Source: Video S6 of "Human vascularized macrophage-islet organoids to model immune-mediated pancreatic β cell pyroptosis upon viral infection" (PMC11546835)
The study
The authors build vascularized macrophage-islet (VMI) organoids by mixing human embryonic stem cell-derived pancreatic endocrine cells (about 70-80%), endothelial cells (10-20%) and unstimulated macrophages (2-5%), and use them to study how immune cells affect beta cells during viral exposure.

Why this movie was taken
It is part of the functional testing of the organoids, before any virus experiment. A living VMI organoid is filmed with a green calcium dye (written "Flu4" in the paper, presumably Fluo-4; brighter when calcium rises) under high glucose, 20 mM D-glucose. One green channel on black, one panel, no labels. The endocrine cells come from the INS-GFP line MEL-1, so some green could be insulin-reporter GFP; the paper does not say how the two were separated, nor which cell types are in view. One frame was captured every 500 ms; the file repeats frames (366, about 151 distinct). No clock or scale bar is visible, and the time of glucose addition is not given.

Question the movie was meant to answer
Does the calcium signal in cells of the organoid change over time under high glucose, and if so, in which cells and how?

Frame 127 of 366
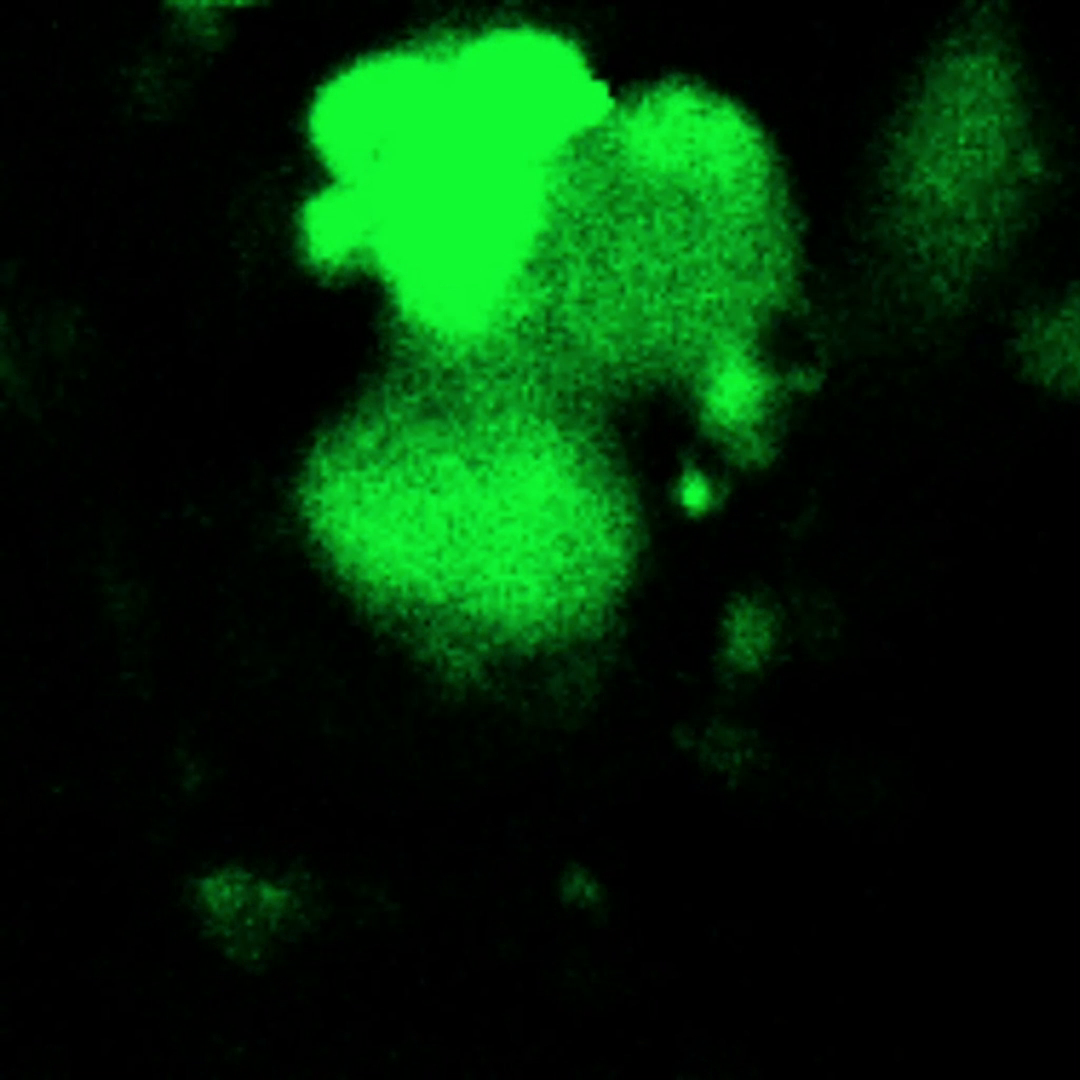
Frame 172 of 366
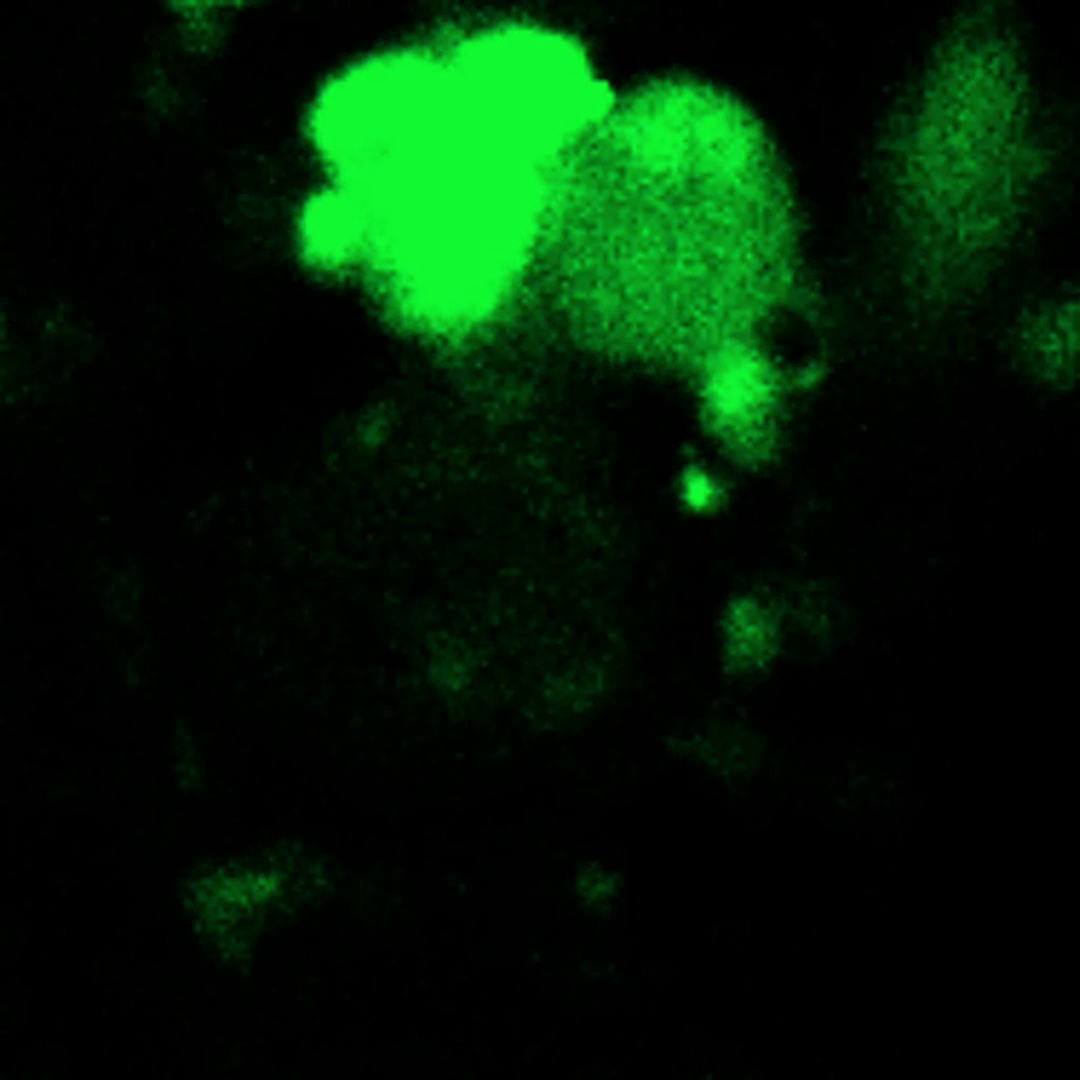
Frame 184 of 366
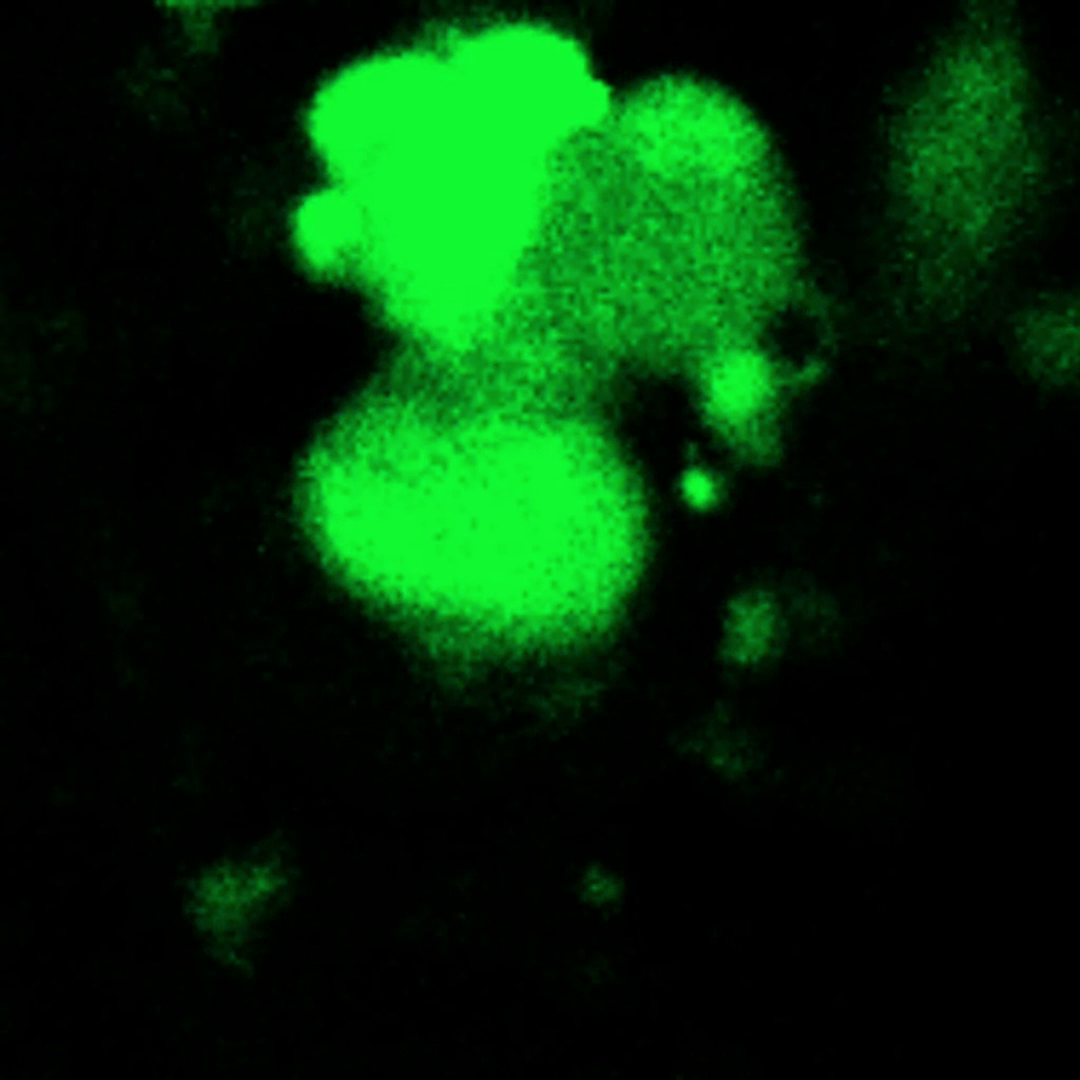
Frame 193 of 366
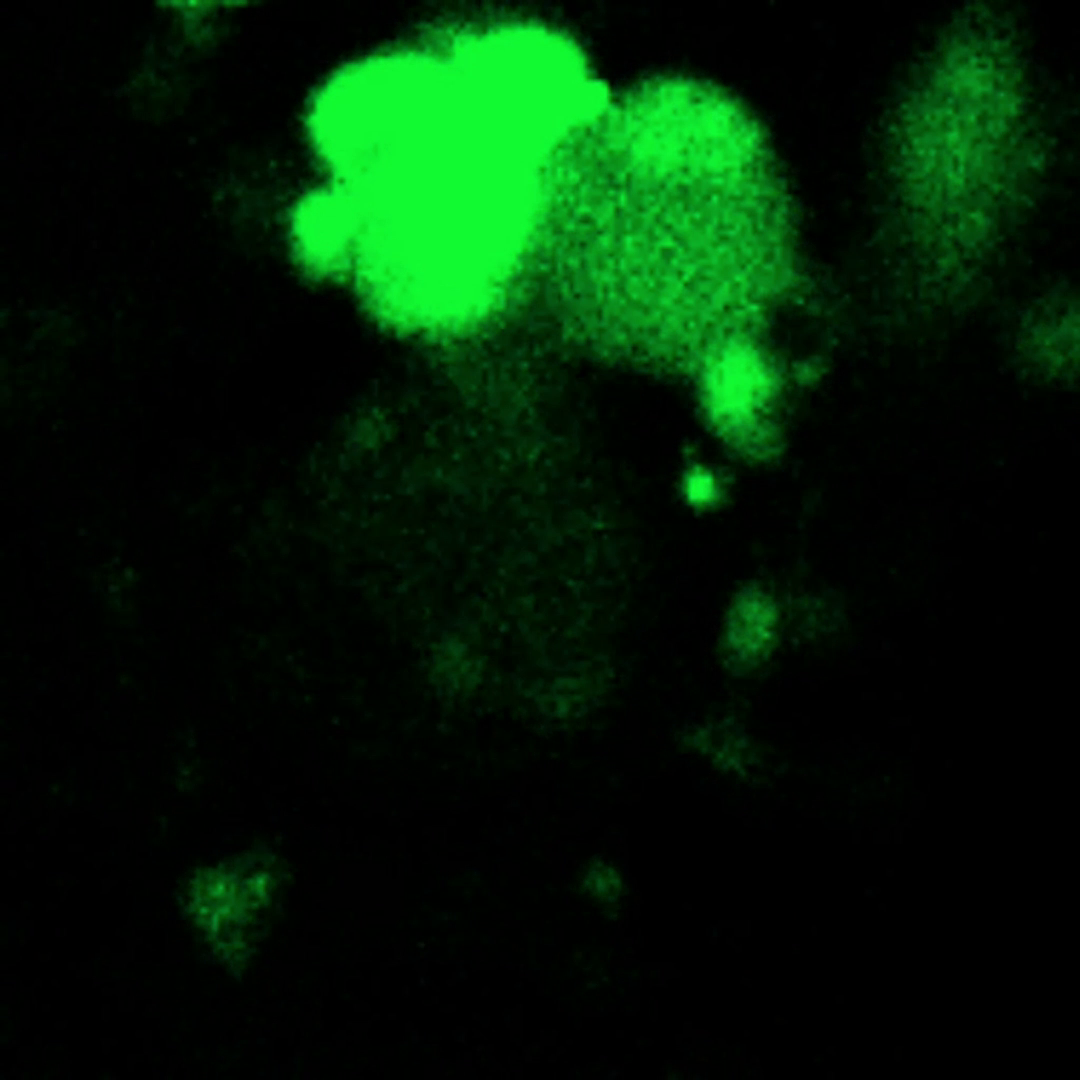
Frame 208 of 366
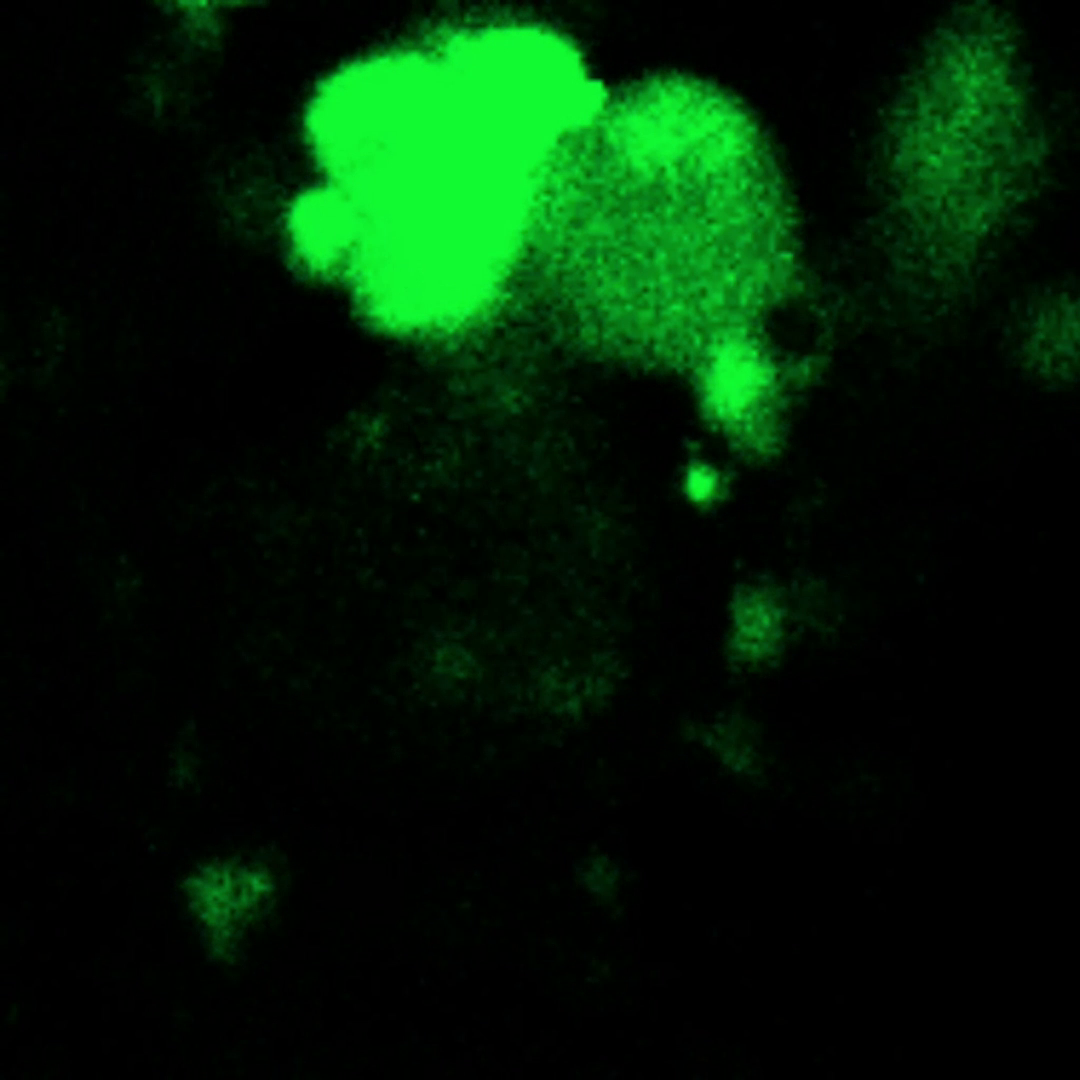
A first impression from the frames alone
The linking zone does not scale with the core, so it may be a separate compartment whose timing varies from pulse to pulse. Seen: at the second rise (frame 127) the core is bright and grainy while the linking zone is weak. At frame 135 the core has dimmed and the zone is almost as bright as it. At the fifth rise (frame 289) the core looks broadly similar to frame 127, but the zone is far brighter and reaches up along the cluster toward the rounded body. Blur from the core should keep a roughly fixed ratio. Inference: the zone may be another cell or a process that sometimes follows the core and sometimes joins it at once or leads, as with variable coupling or a changing initiation site. The weak event at frame 241 is also stronger toward this side. Sampling within one raster scan, clipping, or slow movement of the tissue could imitate this.

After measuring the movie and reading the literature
Area beside a pulsing cell outlasts it once
In one lab-grown islet under high sugar, a dim area beside a rhythmically flashing cell usually brightened in proportion to it, but in one image of one of five large pulses it stayed bright while the cell faded, which may mean a partly separate calcium signal there but could still be a scanning effect.

What cannot be settled comes first. The file gives no raw data, scan direction or cell markers, and one test I ran partly opposes my reading: the excess signal is graded by image row, also in columns outside the linking zone, as a scanning effect would be.

A dark cell-like body in one organoid lights up in five large pulses and one small one within about 30 s under high glucose. Beside it, toward a permanently bright cluster, lies a dim linking zone. The first reader suggested that the zone does not scale with the body ('core') and that its timing varies from pulse to pulse.

Eight images allow both to be measured. In seven, the zone rises by 0.39-0.54 of the core, mean 0.44, SD 0.05. In one, image 133 in the second pulse, the ratio is 0.78, 6.5 SD higher. From 127 to 133 the core falls from 199 to 133 levels while the zone goes from 92 to 104; by 139 the ratio is 0.40. In all 15 combinations of zone position and baseline, 133 remains the highest, by 2.6 to 7.5 SD. Fixed blur or a display curve cannot make a region rise while its only source falls. Image shifts cannot reproduce it, and static spots hardly move.

Scanning order is the chief rival. It would need the signal to fall from about 229 to 153 within about 28 ms and then slow abruptly, which I judge unlikely but cannot exclude. I put a real local calcium difference at about 0.60, without deciding between a neighbouring cell, a gradient or process in the same cell, or a flash in the clipped cluster.

The rest of the claim fails or is untested. The fifth pulse looked different because its core is 85% clipped; extrapolated, its ratio of 0.45-0.60 is near the other peaks. The small event at 241 is about 2 SD. The zone leads in none of five pulses. Variable timing rests on one image; mechanism is untested.

The paper plots the pulses in Figure S4L, with four traces that must all come from the core, and does not mention the zone or synchrony. The nearest paper, PMC3554663, already describes waves in mouse islets that do not always reach one region; PMC6624746 says the same. Only the organoid setting would be new. If real, this is ordinary islet behaviour, seen once.

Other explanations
1. Raster timing within one image, about 0.20. For: implied shared amplitude falls down the image, 225-232 at rows 108-113, 209 at 128, 173 at 138, 153 at 143, 134 at 158, 128 at 183, 120 at 203; left columns outside the zone follow it, 161 at row 138, 153, 151, 136, 126 at 158. Against: for a top-down 500 ms scan of this field (about 1.4 ms per row) it needs a fall from about 229 to 153 in about 28 ms, then slow decline, with only 86 reached 500 ms later. That is too fast for a cell's calcium dye yet too broad for a step (inference); other decays do not show it. Scan direction unknown; noise test uninformative.

2. Movement or focus change, about 0.12. Against: static spots move at most about 1 grid px from 127 to 139; shifting images 127, 139 or 217 upward by 2-16 px gives at most 0.56, and destroys the lower rim, which at 133 is intact. A brief z-shift is not excluded.

3. Core blur alone with fixed ratio, about 0.03: fits 7 of 8 images, fails at 133.

4. Clipping: accounts for the 289 vs 127 contrast (about 0.8 for that sub-claim). For 127 vs 133, about 0.02: core clipping at 127 understates the fall.

5. Other or unknown, about 0.03. Insulin-reporter GFP cannot make a sub-second transient (established knowledge).

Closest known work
Nearest: PMC3554663 (opened). Glucose-driven fast calcium oscillations in mouse islet slices spread as waves with lags; a video legend says the wave 'did not always spread to the region at the right end of the islet, indicating a variable efficiency of the synchronizing mechanism'. Same: one region's participation varies from pulse to pulse. Differs: mouse, many identified cells, fast imaging; here one zone, one pulse.

PMC6624746 (opened): waves spread 'not always from the same source and not always throughout the whole syncytium'.

PMC10027448 (opened): per-wave delays; initiator roles less stable than hubs. Mouse slices.

PMC9428245 (opened): calcium in human iPSC-derived aggregates; passages read give overall glucose response, not cell-pair timing.

PMC5743929, PMC10803032: search openings only, not opened.

Left as new: only the setting, a stem cell-derived islet organoid with macrophages and endothelial cells; no paper on this was found in the searches.

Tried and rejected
Zone relatively brighter at 289 than at 127: core clipping. Zone leading the core: 0 of 5 pulses. Extra zone signal at 241, 103, 145: about 2 SD, not counted. Drift: no vertical jump, spots stable, artificial shifts fail. Choice of zone or baseline as cause: 15 of 15 versions keep 133 highest. Scan direction from noise: uninformative. First report's claim of a compact patch confined to the zone: weakened, since left columns of the upper core share the row-wise grading. The brief's 151 distinct images: I count 61. Replication: no other calcium movie.

